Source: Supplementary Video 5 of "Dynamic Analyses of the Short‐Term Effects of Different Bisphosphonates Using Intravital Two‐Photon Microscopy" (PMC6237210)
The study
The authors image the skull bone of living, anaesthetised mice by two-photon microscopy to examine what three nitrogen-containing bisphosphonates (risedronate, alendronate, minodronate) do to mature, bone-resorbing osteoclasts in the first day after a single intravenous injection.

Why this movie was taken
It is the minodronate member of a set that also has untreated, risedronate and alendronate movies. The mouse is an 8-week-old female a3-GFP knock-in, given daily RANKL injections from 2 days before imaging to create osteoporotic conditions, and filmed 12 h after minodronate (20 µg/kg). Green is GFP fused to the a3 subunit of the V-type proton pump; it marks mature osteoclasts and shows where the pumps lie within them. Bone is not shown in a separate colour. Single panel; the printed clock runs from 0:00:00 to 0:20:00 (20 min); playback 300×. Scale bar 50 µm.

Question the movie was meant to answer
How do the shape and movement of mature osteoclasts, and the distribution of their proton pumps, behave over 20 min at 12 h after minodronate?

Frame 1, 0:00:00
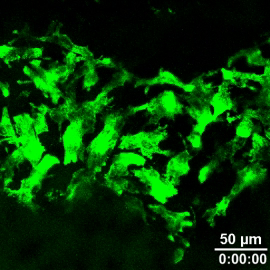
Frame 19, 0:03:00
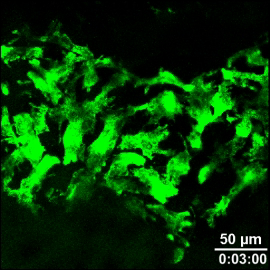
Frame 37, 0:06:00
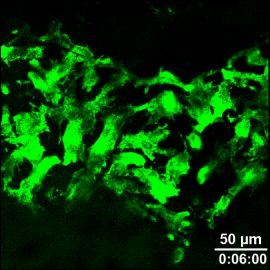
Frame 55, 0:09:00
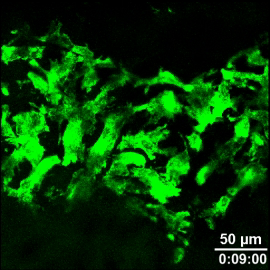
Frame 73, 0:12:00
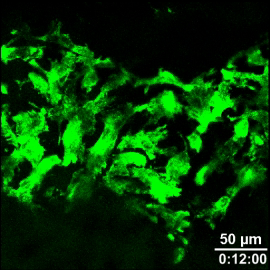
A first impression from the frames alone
An a3-free seam between two osteoclast lobes closes, stays hidden for minutes, then reopens along nearly the same line. Seen: a slit between two lobes is present at the start, is filled by about frame 36, reappears as a fine line around frames 88-92, then lengthens and widens to the end without either lobe moving far. Its return to the same line implies that the boundary persisted while invisible. Inference: two cells, or two lobes of one cell, may press together without fusing and then de-adhere. Incomplete fusion or early fission of one multinucleate cell is the more unusual possibility. Fission and fusion of osteoclasts in RANKL-treated mice are known from other work. One lobe slipping over the other in depth is the main alternative.

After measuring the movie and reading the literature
Gap between two osteoclast lobes closes, then reopens
In a living mouse skull, the lower part of one dark slit between two bone-resorbing cell lobes fills in for about nine minutes and then opens again in nearly the same place, most simply because one lobe's edge pushed across the narrow gap and pulled back.

Mature osteoclasts in living bone carry broad, thin lobes that push and withdraw. The question is whether a slit that vanishes and returns between two lobes records a hidden boundary or a fusion undone. It cannot be settled here: membrane continuity and depth are untested. The evidence is one seam, in one movie.

The event is real. There are 21 distinct images a minute apart. At 0-2 min a dark slit parts the lower lobes, with depth 0.58-0.76 in rows 129-133. At 8-12 min that depth is about zero, and at 16-20 min it is 0.67-0.78, at the same column within a pixel. Closing is gradual and reopening takes one interval, min 14 to 15. Drift, sharpness and the rest of the field show no jump then.

The description needs two corrections. Just above, rows 124-127 stay dark throughout, so the closure is partial. The upper part of the late seam lies about 6 µm left of the early gap, because the left lobe's border retreats.

What closes the slit looks like the right lobe: the filled slit has the brightness of that lobe's rim, and the rim plateau shifts 2-3 px left and returns. The simplest account is a lobe edge that reached over or against its neighbour for about nine minutes and let go. That the boundary persisted is inferred. The Methods do not describe the optical section; if these are projections, as in another paper of the laboratory, overlap alone could hide an open gap. Fusion then fission is unlikely: part of the gap never closed, and cultured multinucleate osteoclasts take about an hour from collision to fusion.

Of 70 slits present at the start, 14 close for at least four minutes and this one reopens. The three other fields give no event above 3 px. A frame shuffle often gives events as large, so rarity is not established, and nothing follows about the drug.

The paper does not mention it. Fig. 2D enlargements omit this corner, and Fig. 1 shows another assay. The nearest work describes metastable connections and separation of osteoclasts in culture; brief touching and RANKL-driven fusion and fission in vivo are also known. What is left as new is a single in vivo instance. The practical lesson is modest: in single-colour movies a vanished boundary should not by itself be scored as fusion, nor its return as fission.

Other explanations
1. Narrowing of the slit below resolution, with no change in contact (0.08). For: it is only 2-3 px wide, and rows 124-127 never close. Against: in rows 130-136 the closed slit is as bright as, or brighter than, the dimmer flank (depth from 0.05 down to -0.36).

2. Local focus or depth tilt (0.07). For: the optical section is not described. Against: no field-wide step, drift or sharpness change at reopening. A tilt confined to these lobes is untested.

3. True fusion followed by fission along the same line (0.04). For: 1.08 fusion and 0.61 fission events/h in soluble-RANKL mice; this mouse had RANKL. Against: part of the gap stays dark throughout, return within about 1 µm, one-minute reopening, and a lag of about 60 min from collision to fusion in cultured multinucleate osteoclasts. Culture fission runs through tubular bridges over hours.

4. a3-GFP moving into and out of a continuous strip of one cell (0.06). For: the marker is the pump, not the membrane. Against: the reopened gap is dark (33-81 in rows 123-135) and joins the outside space at the top. Untested: a membrane dye would decide.

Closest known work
NEAREST: PMC7554939 (opened; review). In culture, mononuclear cells collide and detach, multinucleate cells make 'metastable connections', and large cells wiggle and separate. Same: reversible contact. Left as new: one case in living bone in which the lower part of a seam closes and reopens within about 1 µm of the old line in minutes.

PMC3349023 (opened): before fusion, osteoclasts touch neighbours by membrane extensions for a short moment; separated bodies can return and refuse. Differs: culture, hours, tubular bridges at fission.

PMC7938889 (opened): intravital fusion, fission and recycling in soluble-RANKL mice. Differs: whole-cell events over hours, tibia; no same-seam reversal in the passages read.

PMC5550915 (opened): zipper-like unfused contact lasting about 60 min; an Arp2/3 inhibitor separates connected cells. Differs: cultured cells, drug-induced.

PMC5775424 (opened): intravital osteoclast-osteoblast contact, with osteoclast projections moving while in contact. Differs: the partner is an osteoblast.

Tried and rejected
- Drift, field-wide focus change and repeated frames as the cause: rejected.
- Brightness-only census: missed the target, so it was not used as evidence.
- Rarity by frame shuffling: came out against; shuffled movies often give events as large.
- A minodronate effect: one event, untestable.
- Additive brightness as proof of overlap: not conclusive; the slit only matches the right lobe's rim.
- A faint residual line in the closed part: a dim stripe at x 28-31 is seen in rows 127-133 while closed, but it is also there when the slit is open, so it is texture of the left lobe and not the seam.

